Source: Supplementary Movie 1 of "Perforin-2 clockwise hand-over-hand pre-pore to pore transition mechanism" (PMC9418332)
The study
The authors use high-speed atomic force microscopy (HS-AFM), which scans a fine tip over a sample in liquid, to film perforin-2 (PFN2), a pore-forming immune protein of macrophages. PFN2 assembles into rings of 16 subunits called pre-pores, which acid can convert into membrane pores. They study how this conversion happens.

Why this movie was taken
It is the neutral-pH recording, to be compared with recordings at pH 4.0. The purified mouse PFN2 ectodomain was added to a supported bilayer of E. coli lipids on mica and imaged at pH 7.5 and room temperature. There are no cells and no fluorescent labels; colour shows surface height, with brighter meaning higher. The bright rings are PFN2 pre-pores seen from above. The four panels show the same area: far left, single frames; then, by their labels, averages of frames n to n+1, n to n+2 and n to n+3. One frame per second, with the clock running from 0 to 71 s. Scale bar 50 nm.

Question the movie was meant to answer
How do individual PFN2 rings look and behave over time at neutral pH, and does their shape, height or position change?

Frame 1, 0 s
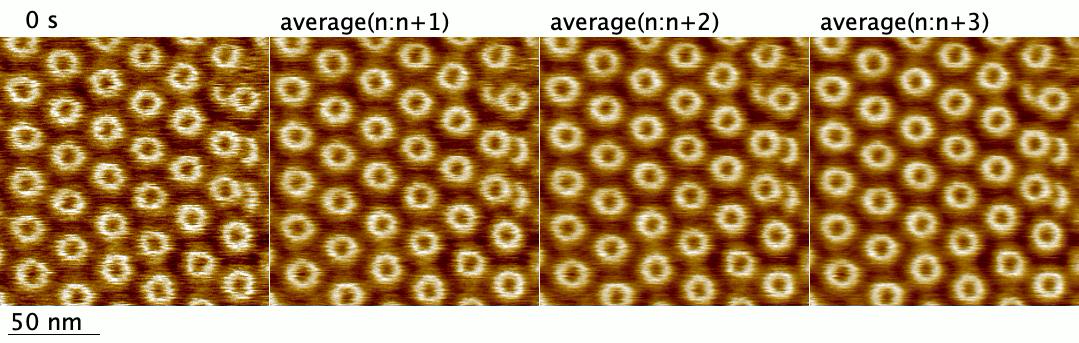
PFN2 arms macrophages against engulfed bacteria. Its MACPF domain carries segments that can refold into membrane-crossing β-hairpins, and its P2 domain binds lipid. In earlier structural work, 16 subunits form a pre-pore that sits on the membrane with its MACPF domains facing away, so insertion requires a large rearrangement. In the cell, phagosome acidification is thought to trigger this, confining pore formation to the compartment holding the microbe. Here the purified ectodomain lies on bacterial lipids at pH 7.5 without that trigger, so the recording tests how stable the unactivated rings are.

At the start, PFN2 is already assembled and densely packed: closed rings of similar size and rim height sit about 25 nm apart in a near-hexagonal array. The raised rims are narrower than this spacing, so the tip is probably tracing only the top of each complex while wider parts below approach their neighbours. Rings remain crisp in the four-frame average, which implies they barely move over about 3 s. Along one edge, closely apposed rings and arc-like features break the packing, possibly incomplete or crowded assemblies. The uniform height fits a population of pre-pores, but the central depressions alone do not show that the membrane is perforated.

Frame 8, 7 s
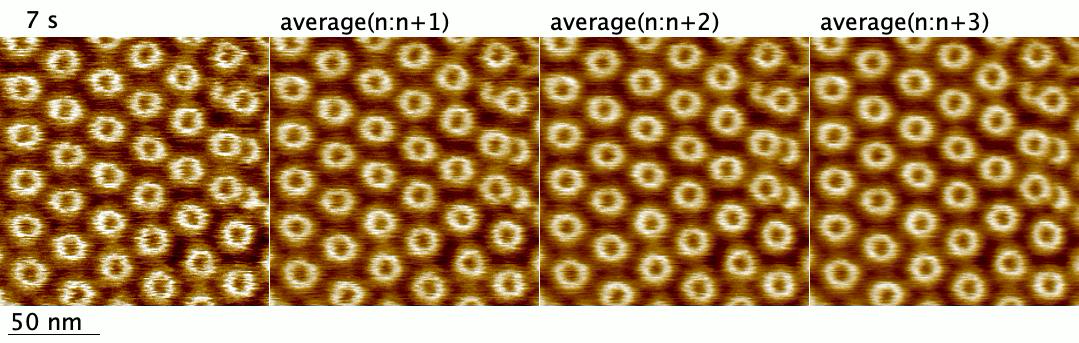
The PFN2 rings hold their pre-pore arrangement through the first 7 s at neutral pH. Each ring keeps its place among the same neighbours, none disappears, and none shows a lasting rise above the others. A rise is the sign to look for: in earlier HS-AFM, acid-triggered conversion made PFN2 about 4 nm taller, because the MACPF domain swings round over a membrane-anchored P2 domain [PMC6989145]. Rim outlines and heights flicker from second to second, but the changes reverse, often affect many rings together and shrink on averaging, so tip-tracking noise explains them better than subunits refolding.

The closely apposed rings and arcs at the disordered edge also persist, without visibly closing into new rings or coming apart. The immobility need not reflect pH: in other AFM work, isolated pre-pores slide on a bilayer and become still only when packed in a lattice [PMC6753088]. The steady height is the more telling sign that the MACPF domains remain uninserted, although 7 s cannot exclude rare conversions. Because individual subunits are not clearly resolved, rings could also rotate in place unnoticed.

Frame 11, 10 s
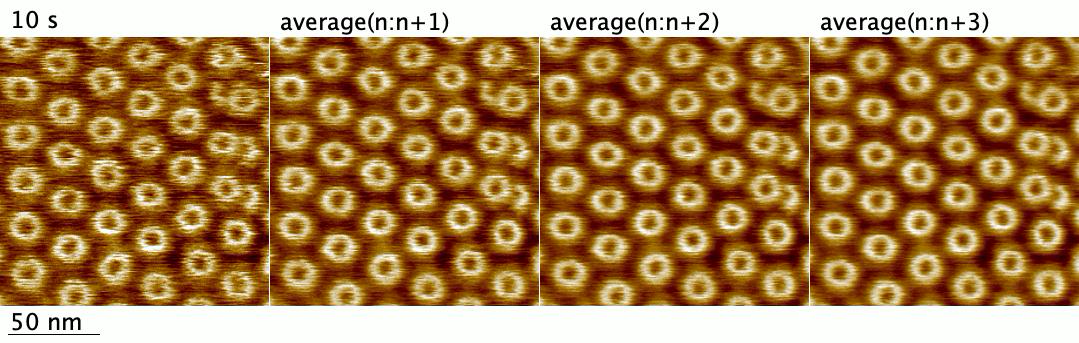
The PFN2 rings remain stable pre-pores from 7 to 10 s: every ring I can follow keeps its neighbours and its closed outline, and none rises above its neighbours as a converting complex should.

The rims look lower at 8 s, most clearly in the upper rows, recover at 9 s and look lower across the array at 10 s. This is not a step toward the pore. It goes in the wrong direction, many rings change together rather than one by one, and a MACPF domain that had refolded into the membrane is unlikely to return within a second. A shift in tip tracking or height contrast is the likelier cause.

At the disordered edge, the crowded rings and arcs blur more than the lattice rings in single frames but return in the averages. They may be less firmly held, since they lack regular neighbours, but nothing shows them exchanging subunits or closing.

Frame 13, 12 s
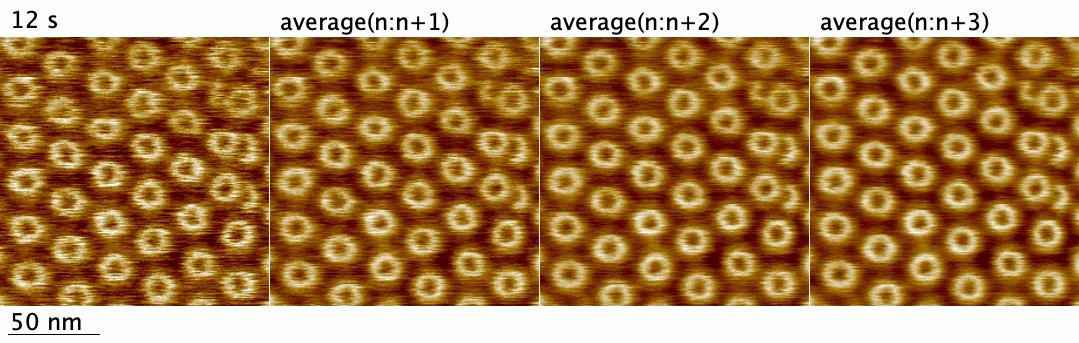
The PFN2 pre-pores stay in place and uninserted from 10 to 12 s; no ring leaves its lattice site, opens for good or merges with a neighbour. At 12 s, two or three rings in the upper lattice become faint and ragged. Conversion should make a ring stand taller, so this fading is not what insertion would look like. The rings lie in nearly the same band of scan lines, within an array that has been losing contrast since 10 s, and they were closed and raised a second or two earlier. A brief loss of tip contact fits best, though slight movement of the exposed MACPF domains could add to the raggedness.

The arcs beside the crowded edge rings neither grow nor close. If they are incomplete assemblies, they are gaining no visible subunits, perhaps because little free PFN2 remains or because neighbours block access.

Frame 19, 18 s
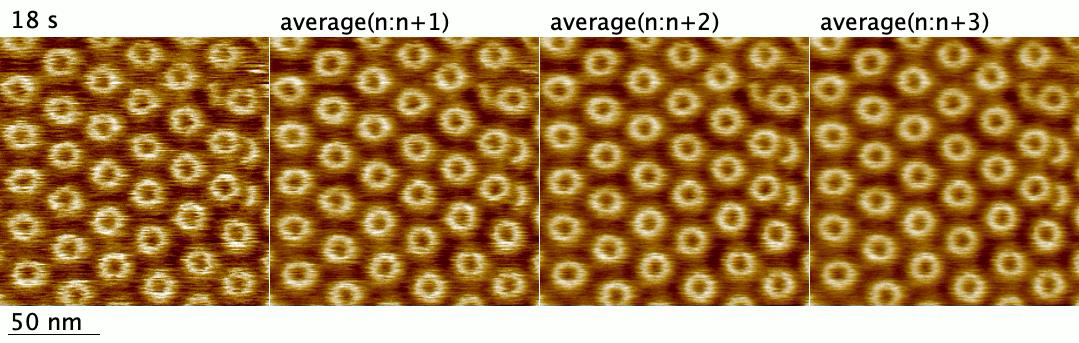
The PFN2 rings stay locked as pre-pores from 12 to 18 s, and the rings that looked faint and ragged at 12 s are raised and closed again a second later and at 18 s, on the same lattice sites. Their fading was therefore a momentary tracking loss and no change of state. The whole array dims again at 15 s and recovers by 16 to 17 s, with no ring standing lastingly above the rest.

The likely basis is an energy barrier: at neutral pH, the MACPF segments destined to become β-hairpins probably stay folded, and room-temperature fluctuations do not visibly release them in these few seconds. Work with disulfide locks shows that both the contact between the MACPF and P2 domains and the folded hairpin segment must be released before pores form [PMC6989145]. P2 contacts with lipid, together with the packed neighbours, may hold each complex in place.

At the disordered edge, the arcs still lie against their neighbouring rings and do not clearly lengthen, close or detach, so I see no assembly or disassembly there either.

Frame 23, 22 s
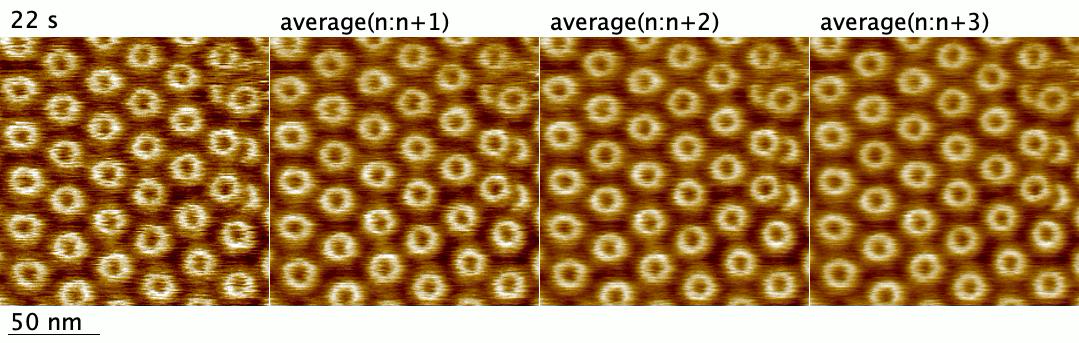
The PFN2 rings remain uninserted pre-pores from 18 to 22 s. Every lattice ring I can follow keeps its site and neighbours, and none rises lastingly above the rest.

The array looks lower at 19 s and partly recovers at 20 s. At 21 s, rings scanned in the upper part are faint while those lower down stand high, and by 22 s most of the upper rings are high again. A height change that divides the array by scan position strengthens the case for shifting tip contact, since conversion would strike rings according to their own state.

Some rims seem to open on one side at 19 s but are closed again within a second or so, so these gaps do not show subunits leaving. The point matters because a complete ring is thought to need to crack open before its MACPF domains can rotate [PMC9713709]. The contacts between the 16 subunits evidently hold, although a brief flexing of the exposed MACPF domains would be hard to tell from noise.

The arcs at the disordered edge persist without visible growth. The crowded pair near the upper corner is smeared at 19 s, but its ring and arc are traced again by 22 s.

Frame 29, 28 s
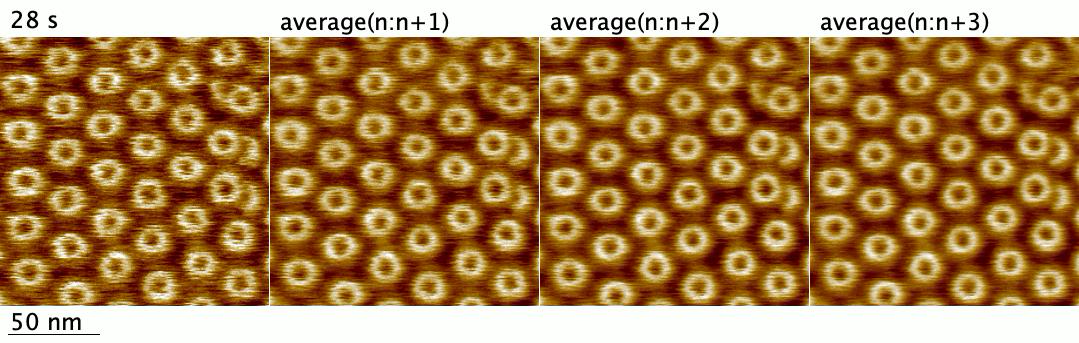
The PFN2 pre-pores neither insert nor rearrange between 22 and 28 s. Every lattice ring I can follow keeps its site, closed rim and neighbours. Rings in the upper part look faint and ragged at 25 s and again at 27 s, but the same rings stand high at 26 s and have mostly recovered by 28 s, so these dips add no evidence of MACPF refolding.

The accumulated time now says something about the energy barrier. Roughly 30 rings followed for 28 s give over 800 ring-seconds without a lasting rise in any of them. If each ring converted independently at a constant rate, its average waiting time at pH 7.5 would probably be several minutes or longer. Neighbours could add to this stability by restricting movement, so pH is not the only possible cause.

The crowded group near the upper corner, smeared in several single frames, still shows its ring and adjoining arc in the averages at 28 s. The arc has not visibly grown or closed.

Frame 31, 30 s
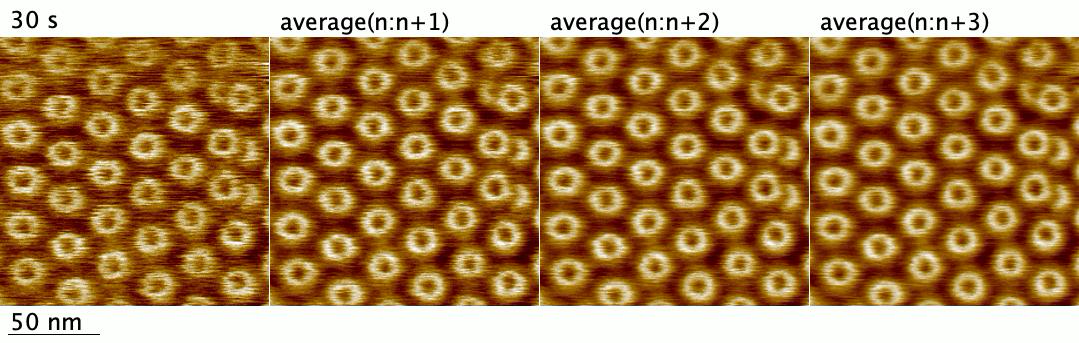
The PFN2 rings remain pre-pores from 28 to 30 s, with every lattice ring I can follow on its site. At 29 s the rims stand high and sharp across the whole array. At 30 s they look lower, most strongly in the upper rows, where the topmost rings almost vanish. So many neighbours fading together within one second, and downward, repeats the scan-dependent loss of contrast seen before and gives no sign of MACPF insertion. The topmost edge ring has a weak stretch in its rim at 29 s; it lies in the noisiest scan rows, so I do not read it as a crack.

The sharp view at 29 s says more about the disordered edge. Two of the arcs reach roughly four-fifths of the rim height of lattice rings and the upper corner arc less, so they are probably PFN2 subunits in the same upright, uninserted state. Their open sides face the adjoining rings, which suggests that the neighbour occupies the space needed for closure. They could instead be complete rings partly hidden by overlap, and the surface height cannot separate these possibilities. Neither arcs nor rings visibly gain or lose subunits.

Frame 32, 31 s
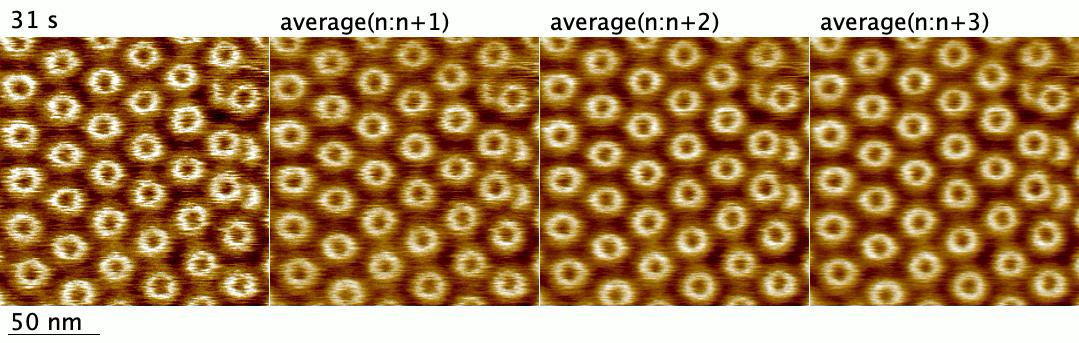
The PFN2 rings remain uninserted pre-pores, and the upper rings that looked low at 30 s are high and closed again at 31 s, each on its original site. A quick, collective return to the usual height is not how MACPF domains refolding into membrane-spanning hairpins would behave: that should leave single rings taller, and for good. The 30 s dip was therefore another loss of tip contact or height contrast.

The clearer view also shows the two arcs on the lower edge rings as short, raised segments, with a narrow lower gap separating them from the neighbouring rims. This favours separate, partial PFN2 assemblies over subunits fused to the rings, and their height, a little below the rims, makes stacking on complete rings less likely, though not excluded. The arc in the upper corner group seemed to touch its ring at 30 s, but the averages keep it in the same place, so I do not read the gap as detachment. No arc visibly grows or closes.

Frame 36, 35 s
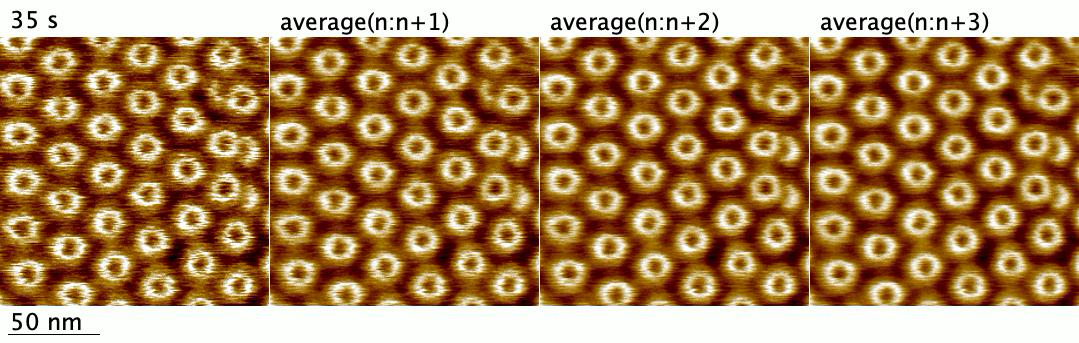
The PFN2 rings remain uninserted pre-pores from 31 to 35 s. Each lattice ring I can follow keeps its site, closed rim and raised height, and there is little of the array-wide dimming seen earlier. Rims change from round to slightly angular, and one interior ring has a high patch on one side at 34 s. A local rise is where conversion would be expected to start, but this patch is no higher than the tallest spots on other rings and is fading a second later with the ring still closed. Tracing noise explains it as well as flexing of the exposed MACPF domains, and it does not mark subunits refolding in sequence.

The edge arcs also stay beside the same two rings, but the gap between them opens and closes: it is fairly clear at 32 s, while the upper arc appears to touch its ring at 35 s. The gap at 31 s is therefore weak evidence for separate assemblies. Partial assemblies still seem probable, but contact or overlap with the neighbouring rings remains possible. No arc visibly lengthens into a ring.

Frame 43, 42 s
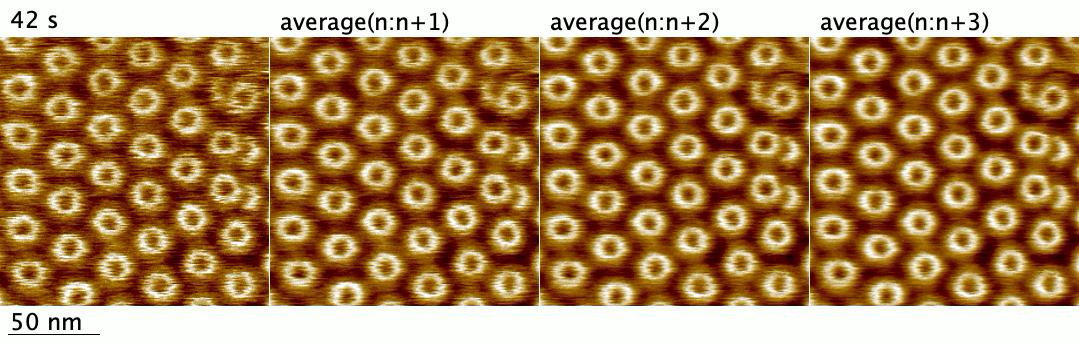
The PFN2 rings remain uninserted pre-pores from 35 to 42 s, with the lattice rings keeping their sites, neighbours and closed rims. The array looks lower at 38 s, is high again by 39 to 40 s, and fades again at 42 s, strongest in the upper rows; this is the same collective contrast loss. With no lasting rise in roughly 1,200 ring-seconds, the average wait for conversion, if rings act independently, is probably at least six or seven minutes.

The upper corner ring and its arc behave somewhat differently. At 42 s both are smeared, while lattice rings in the same scan rows, though faint, keep clear outlines, so tracking loss alone may not explain it. These complexes probably wobble faster than the scan, being less tightly held by neighbours, yet the averages keep them in place. At another edge pair, a streak bridging ring and arc at 36 s is gone a second later, so they have not fused.

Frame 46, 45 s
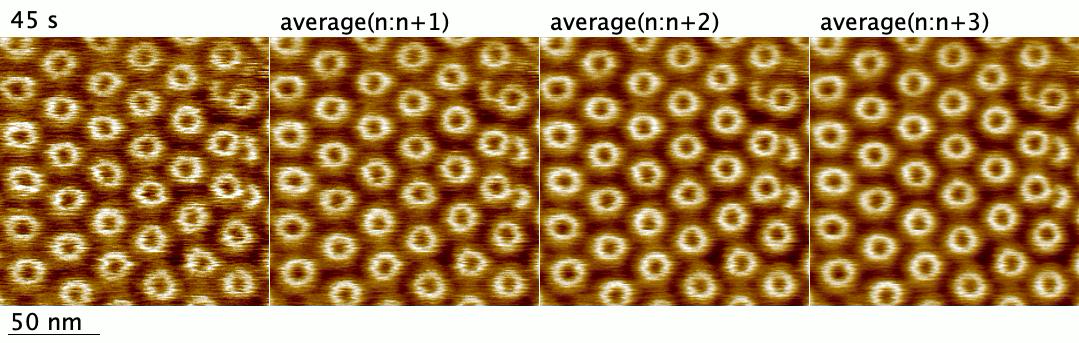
The PFN2 rings remain uninserted pre-pores from 42 to 45 s. The rims faded at 42 s stand high again at 43 s on the same sites, and the weaker dimming at 44 to 45 s is again shared across many rings. One ring in the lower rows is ragged at 45 s, but it was closed in the seconds before and is no taller than its neighbours, so a noisy trace is likelier than subunits leaving or refolding.

The upper corner pair is more informative. Its arc, smeared at 42 s, appears from 43 to 45 s as a hook whose lower end reaches toward the adjoining ring. This persistence makes contact or overlap more likely and suggests any wobble is intermittent. The pair also looks lower than nearby lattice rings, the ring by roughly a tenth and the arc by more. That argues against partial insertion, since PFN2 gains height when it converts [PMC6989145]. A looser assembly that yields to the tip, or one with fewer subunits, fits better.

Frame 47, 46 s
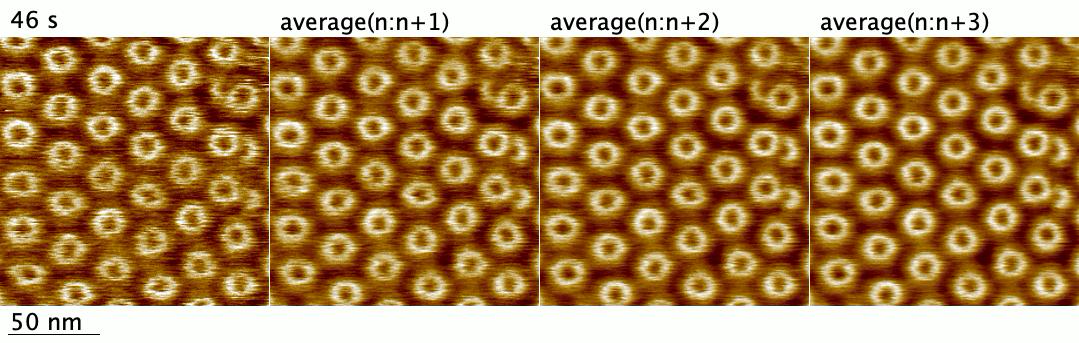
The PFN2 rings remain uninserted pre-pores at 46 s, each lattice ring still closed and on its site. Rings in the middle rows and the lower rows look lower than a second earlier, while those in the upper rows stand high. Rings at the same scan level dim together, and they dim rather than rise, so this fits lost tip contact or height contrast better than MACPF domains refolding independently.

The lower ring that was ragged at 45 s is faint but closed now, with its rows faint as a group. This supports the view that it neither lost subunits nor inserted.

The upper corner arc still curves beside its ring without closing, even though nearby lattice rings are well traced. Its persistence fits a stalled partial assembly or an overlapped ring, and this second does not separate the two.

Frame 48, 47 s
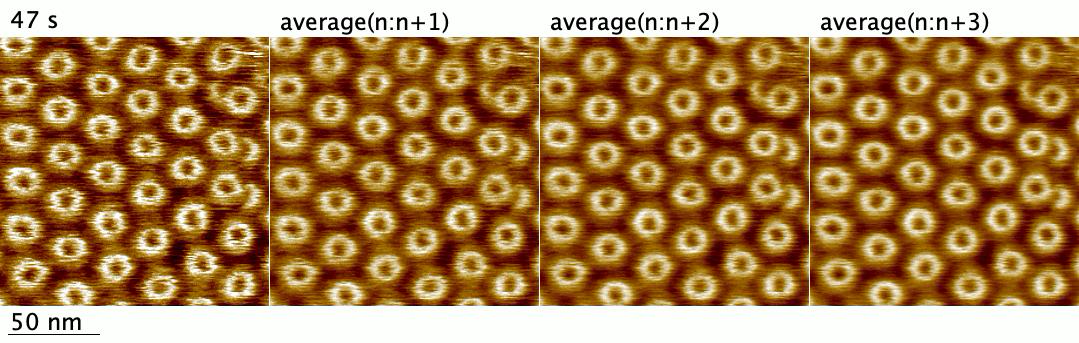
The PFN2 rings remain uninserted pre-pores at 47 s. The middle and lower rings that looked low a second ago stand high and closed again, including the lower ring followed since 45 s. So collective a change in height, gone within a second, was lost tip contact or height contrast; conversion should leave single rings lastingly taller.

Rings in the upper rows are displaced slightly, by a few nanometres at most, but they shift together and keep their neighbours, so this is better read as drift or scan distortion than as PFN2 diffusing in the bilayer.

At the disordered edge, a thin high streak runs outward from the topmost ring into the neighbouring gap, while lattice rings in the same rows are well traced. Most of the streak lies beyond the ring's rim, so it may be something mobile in the gap or a local tip disturbance, and does not show the ring itself coming loose. The nearby arc still curves beside its ring, and the other arcs remain against theirs, without visible growth or closure.

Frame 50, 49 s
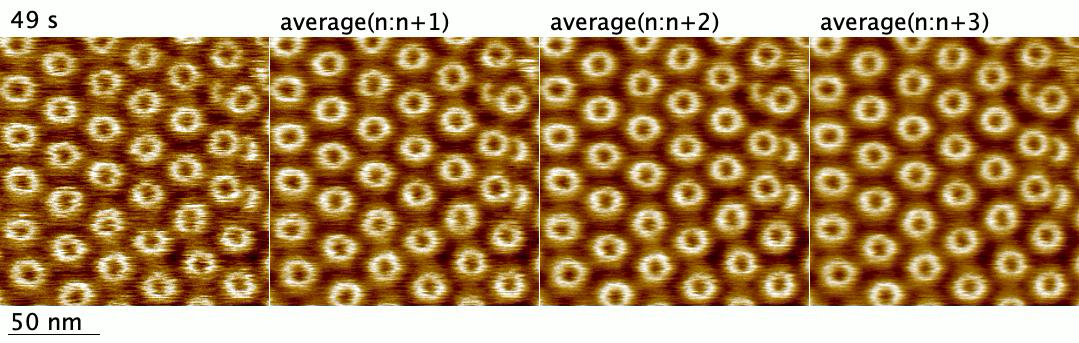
The PFN2 rings remain uninserted pre-pores from 47 to 49 s: each lattice ring I can follow stays closed on its site. The rims are high at 48 s and fainter across many rings at 49 s, the same shared dimming as before, so it is not evidence of MACPF refolding.

The edge beside the topmost ring is more informative. The streak seen there at 47 s becomes a separate patch in the neighbouring gap at 48 s, standing higher than the ring rims, and at 49 s a smaller, weaker patch remains while the ring itself is closed and round. Unusual height is what a converting complex should show, but no ring occupied this gap, so it is not a visible pre-pore turning into a pore. The patch is probably mobile material, perhaps a PFN2 subunit or partial assembly moving between scan lines, although a local tip disturbance could look similar. It does not visibly join any ring. The nearby arcs persist without growing or closing.

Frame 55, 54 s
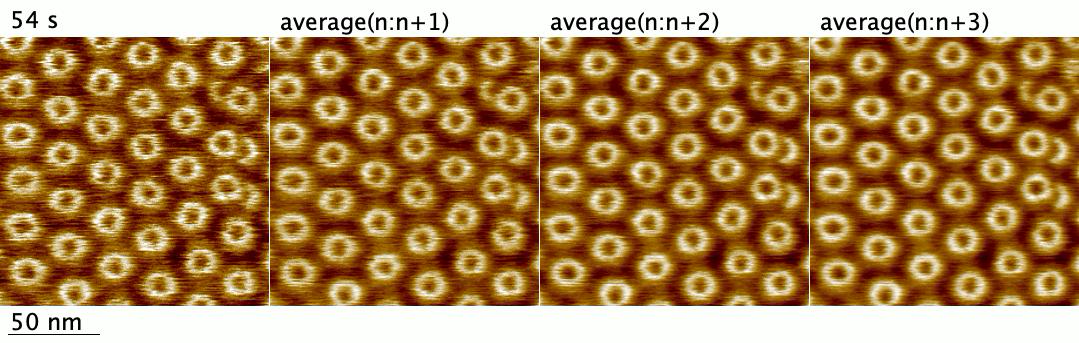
The PFN2 rings remain uninserted pre-pores from 49 to 54 s: each lattice ring I can follow stays closed on its site, and the dimming at 53 s is shared across the array and partly reversed a second later.

The upper corner ring stays roughly a tenth lower than lattice rings in the same rows throughout, without a trend. Being low rather than tall, it is not converting, and a loosely held complex that yields to the tip remains the better explanation. The two arcs on the other edge rings are well traced at 51 to 52 s as crescents of steady length opening toward their neighbours, so they are not visibly gaining subunits.

The patch near the topmost ring stays in the same gap from 49 to 51 s, is largest and tallest at 52 s, and is weak at 53 s and gone at 54 s. Material that lingers for several seconds and then leaves suggests something loosely tethered there, or a recurring tip disturbance, rather than PFN2 diffusing freely. It leaves no tall structure behind, as a membrane-inserted pore should.

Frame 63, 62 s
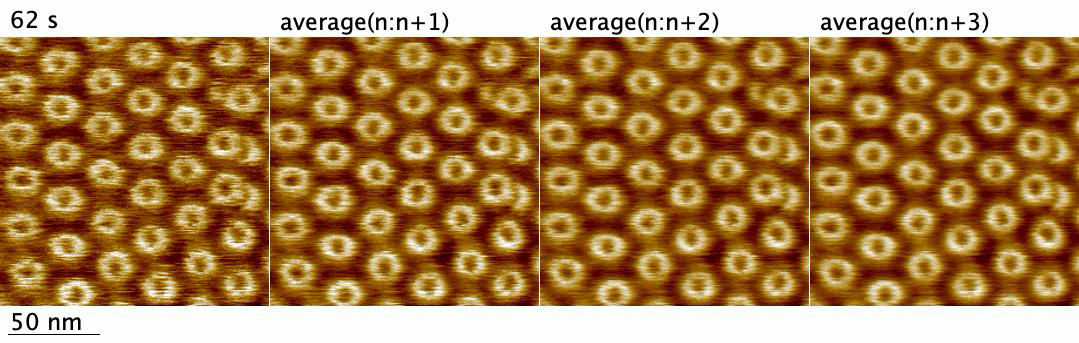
The PFN2 rings remain uninserted pre-pores from 54 to 62 s, with each lattice ring I can follow still closed, on its site and beside the same neighbours. Rims fade across the array at 60 s, most in the middle rows, recover at 61 s except partly in the upper rows, and fade again at 62 s. Such shared, quickly reversing fading again fits lost tip contact or height contrast better than independent MACPF refolding. With about 1,800 ring-seconds and no lasting rise, the average wait for conversion is probably at least ten minutes, if rings act independently.

The upper corner ring and its arc are smeared at 58 s, while lattice rings in similar scan rows are well traced, yet the pair is traced again by 59 to 60 s and persists at 62 s. This supports local looseness without escape or disassembly. The two arcs at the other edge rings also stay put, with no visible growth or closure.

